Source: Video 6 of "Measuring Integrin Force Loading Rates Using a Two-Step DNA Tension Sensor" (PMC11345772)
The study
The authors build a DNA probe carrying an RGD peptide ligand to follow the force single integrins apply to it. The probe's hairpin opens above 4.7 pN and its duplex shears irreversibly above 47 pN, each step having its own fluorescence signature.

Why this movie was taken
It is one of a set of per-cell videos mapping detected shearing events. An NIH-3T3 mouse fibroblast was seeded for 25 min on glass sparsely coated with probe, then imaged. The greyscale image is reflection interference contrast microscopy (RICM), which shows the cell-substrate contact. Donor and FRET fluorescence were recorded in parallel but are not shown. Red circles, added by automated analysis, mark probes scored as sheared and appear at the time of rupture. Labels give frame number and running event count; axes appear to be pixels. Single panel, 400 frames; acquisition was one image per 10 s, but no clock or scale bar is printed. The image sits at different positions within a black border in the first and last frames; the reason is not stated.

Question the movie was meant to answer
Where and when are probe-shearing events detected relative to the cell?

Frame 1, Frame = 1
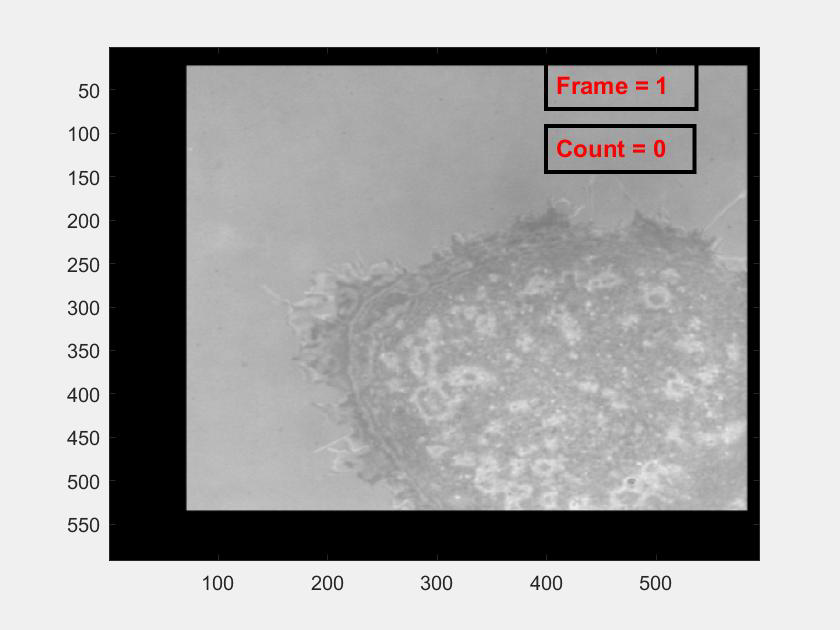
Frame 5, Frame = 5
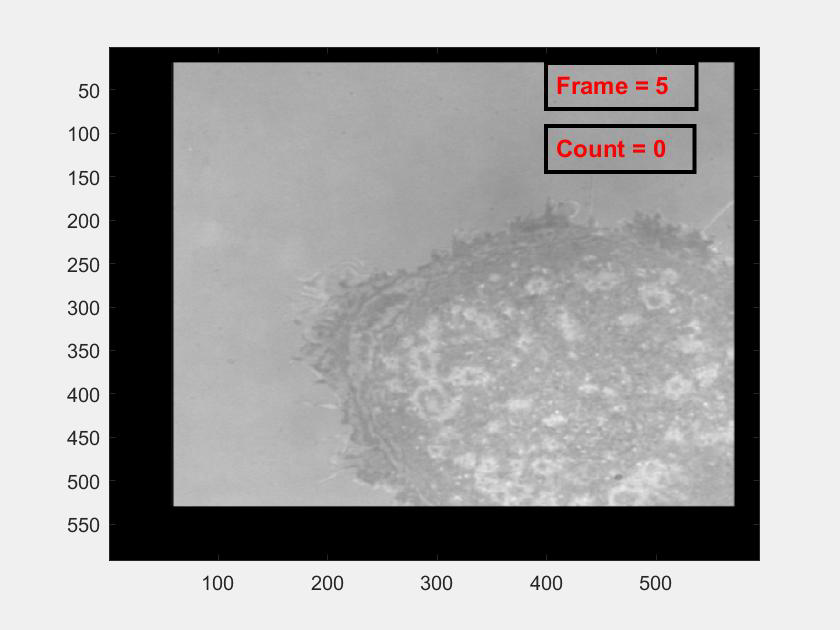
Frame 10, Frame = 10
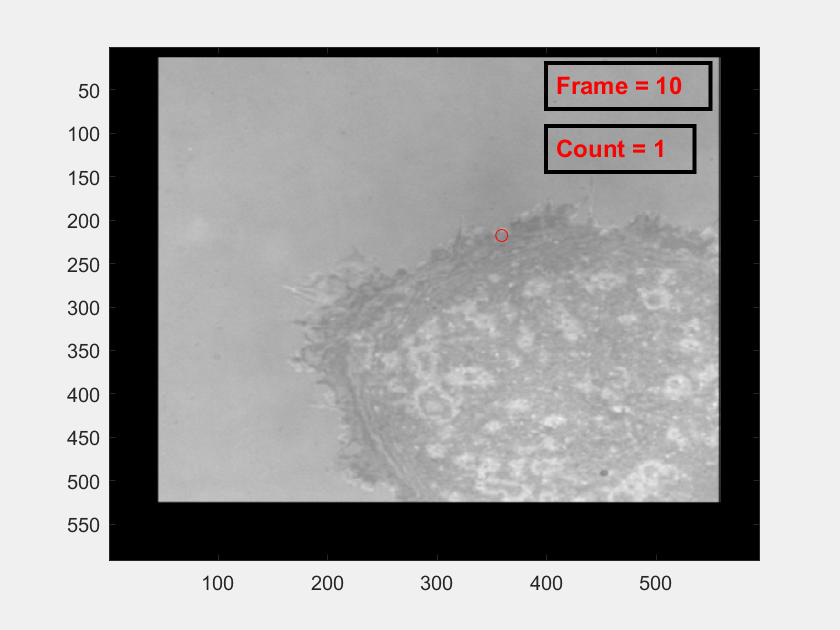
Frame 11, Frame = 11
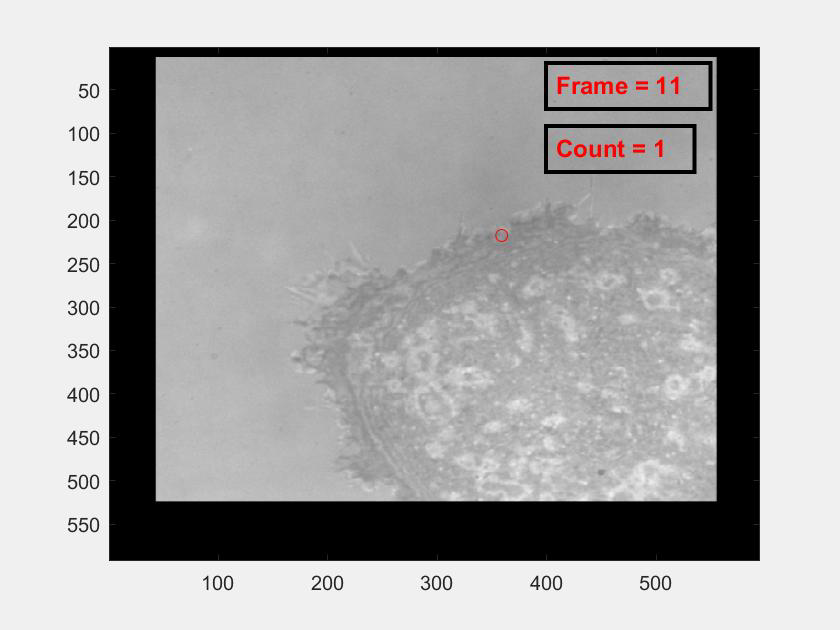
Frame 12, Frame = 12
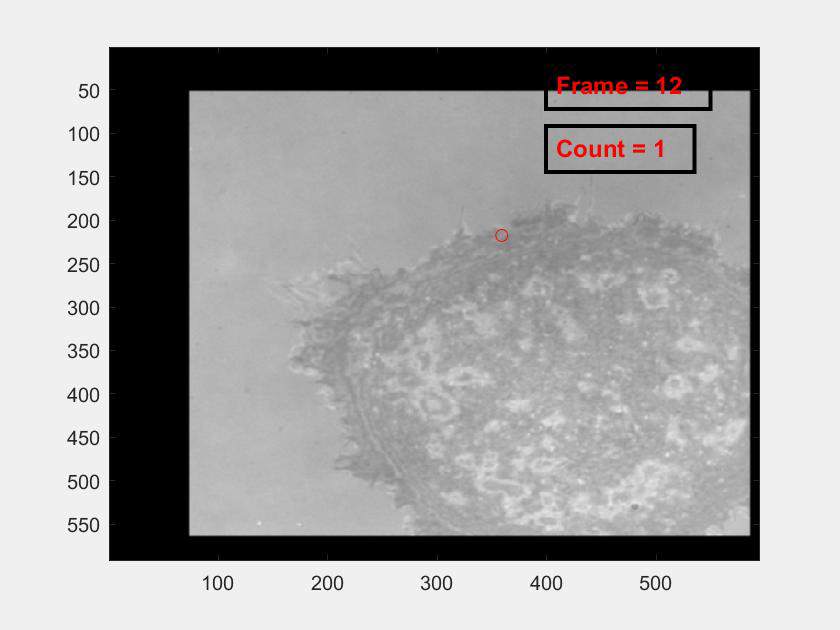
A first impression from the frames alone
Peripheral ruptures may partly reflect where fresh probes remain, since probes sheared under the cell before imaging cannot be scored again. Seen in frames: the three late events (frames 232, 303, 321) lie on glass outside the cell's starting footprint, and the first comes within minutes of the start in the peripheral band. None is first scored under the interior. Background: shearing is irreversible and the cell had been seeded for 25 min before frame 1. Inference: interior and old-margin probes could already have been broken or bleached, so the edge pattern may combine high force with access to unspent probes. The notes mention probe sparsity but not prior depletion.

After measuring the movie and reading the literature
Spent probes alone unlikely to explain edge ruptures
Force probes break mainly at the cell's edge, and some were already broken before filming, but in the one cell where it could be tested, probes under the middle still open often, so loss of probes there is unlikely to be the main reason for the edge pattern.

A spreading fibroblast breaks RGD-bearing DNA probes mostly around its rim. Each probe breaks once, and cells sat on the glass for 25 minutes before filming, so the first reader asked whether the rim pattern partly shows where unbroken probes remain.

The deciding test, intact probes at frame 1 inside and outside the cell, cannot be run: no fluorescence movie is supplied and closed probes are dark. What follows is indirect.

The observation holds. In cell #4, 3 of 4 ruptures lie on glass bare at frame 1, 1 of 4 in the existing margin and 0 of 4 under the interior. The jumping border is drift correction. Peripheral rupture recurs in 3 of 3 further cells; rupture mostly off the starting footprint in 2 of 3.

The premise is printed: the authors report previously opened or sheared probes at t=0 and show them in Fig. 3a.

The consequence was testable in 1 cell, #1, which has a companion movie of low-force openings. An opening should need the quencher strand and so mark an unsheared probe (inference). 36-114 openings fall deep under the cell, at 1.4-1.8 times the bare-glass rate (p=0.0003-0.11). Only 0-1 of 38 ruptures are deep, giving an edge enrichment of 6-21 fold, poorly fixed; openings are enriched 3.5-3.7 fold. Under uniform force, 83-95% of interior probes would have to be gone. FRET spots present before imaging are already concentrated at the margin, by eye.

Several measurements weaken this. Rupture per opening, lower inside, is not secure (p=0.014-0.17 against inner plus deep; 0.06-0.39 against deep alone). The deep opening excess fails at the widest zones (p=0.11). With earlier, less accurate outlines, late ruptures were denser in the inner zone than at the edge, on 4 events, and deep openings fell late while bare-glass ones rose, as continuing depletion would give. Openings before frame 67 are almost unscored. Interior openings mix force with quencher bleaching, so they show intact probes exist, not equal density. Outlines were hand-drawn and about 9% too many openings were detected.

Edge engagement and force as the main cause is therefore about 70% likely; no perturbation tested it. A minor depletion effect remains open: new glass in the edge band gave 14 ruptures against 9-12 on old glass, 1.8-2.1 times per area-time (p=0.07-0.21), but openings rose too and protrusion would do the same.

The nearest paper is the source itself; it does not normalise ruptures to surviving probes in the parts I read, and some live-cell SI figures (S16-S18, S22-S26) I know only from text. The finding is a fair caveat, not a discovery.

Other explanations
1. Prior depletion as the main cause of the edge pattern: about 10%. For: probes were sheared before frame 1 (text; Fig. 3a); deep openings declined late relative to bare glass. Against: t=0 FRET record itself peripheral by eye; 83-95% interior loss needed; intact probes still open inside (1 cell).
2. Prior depletion as a minor add-on: about 45%. For: within cell #1's edge band, new glass had 14 ruptures against 9-12 on old, 1.8-2.1 times per area-time. Against: p=0.10, 0.21, 0.07; openings also rise 1.35-1.5 fold, which protrusion would equally give.
3. Detection bias under the cell (autofluorescence, uneven TIRF, crowded spots rejected, nuclease damage): about 20-25% as a contributor. For: the paper says some ignored events may be true shears; early openings are almost unscored everywhere. Against: deep openings detected above bare-glass rate.
4. False marks or registration error in cell #4: about 3%. Against: registration checked, 4 of 4 marks hug a margin. For: one cell #3 mark lies away from the cell body.

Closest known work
Nearest: PMC11345772 (source, opened): pre-imaging opened/sheared probes and peripheral rupture are both reported; depletion as a spatial sampling bias is not discussed in the parts read. PMC5109487 (opened by keyword, one passage matched): irreversible tension gauge tethers keep rupturing up to 4 h, in and outside focal adhesions; ensemble and cumulative, not single-molecule scoring. PMC8097079 (opened by keyword, no match). PMC10147940 (abstract only): mechanical history by tether rupture, read by flow cytometry, no cell map. Four abstract-level searches gave no paper on prior rupture biasing edge maps; weak evidence of absence. What is left as new: only an unproven caveat, plus a rough opening-normalised comparison in one cell.

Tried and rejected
Automatic texture segmentation of the RICM: swallowed filopodia, dust and bare glass; replaced by hand outlines. First zone analysis let the cell run past the left and bottom of the field, so left-margin events counted as deep: deep/bare opening ratio 2.4, 3 deep ruptures, edge vs interior rupture per opening p=0.17. Corrected in a check (1.4-1.8; 0-1 deep ruptures). The correction lowered the opening excess but raised the rupture enrichment. The time-split results exist only for a check and were not repeated with corrected outlines. Counting t=0 spots: figure pixels not on disk, so by eye. Old-vs-new test in cell #4: too few events. One of 40 printed cell #1 ruptures was not recovered (39 found). Video 2 was viewed, not quantified.

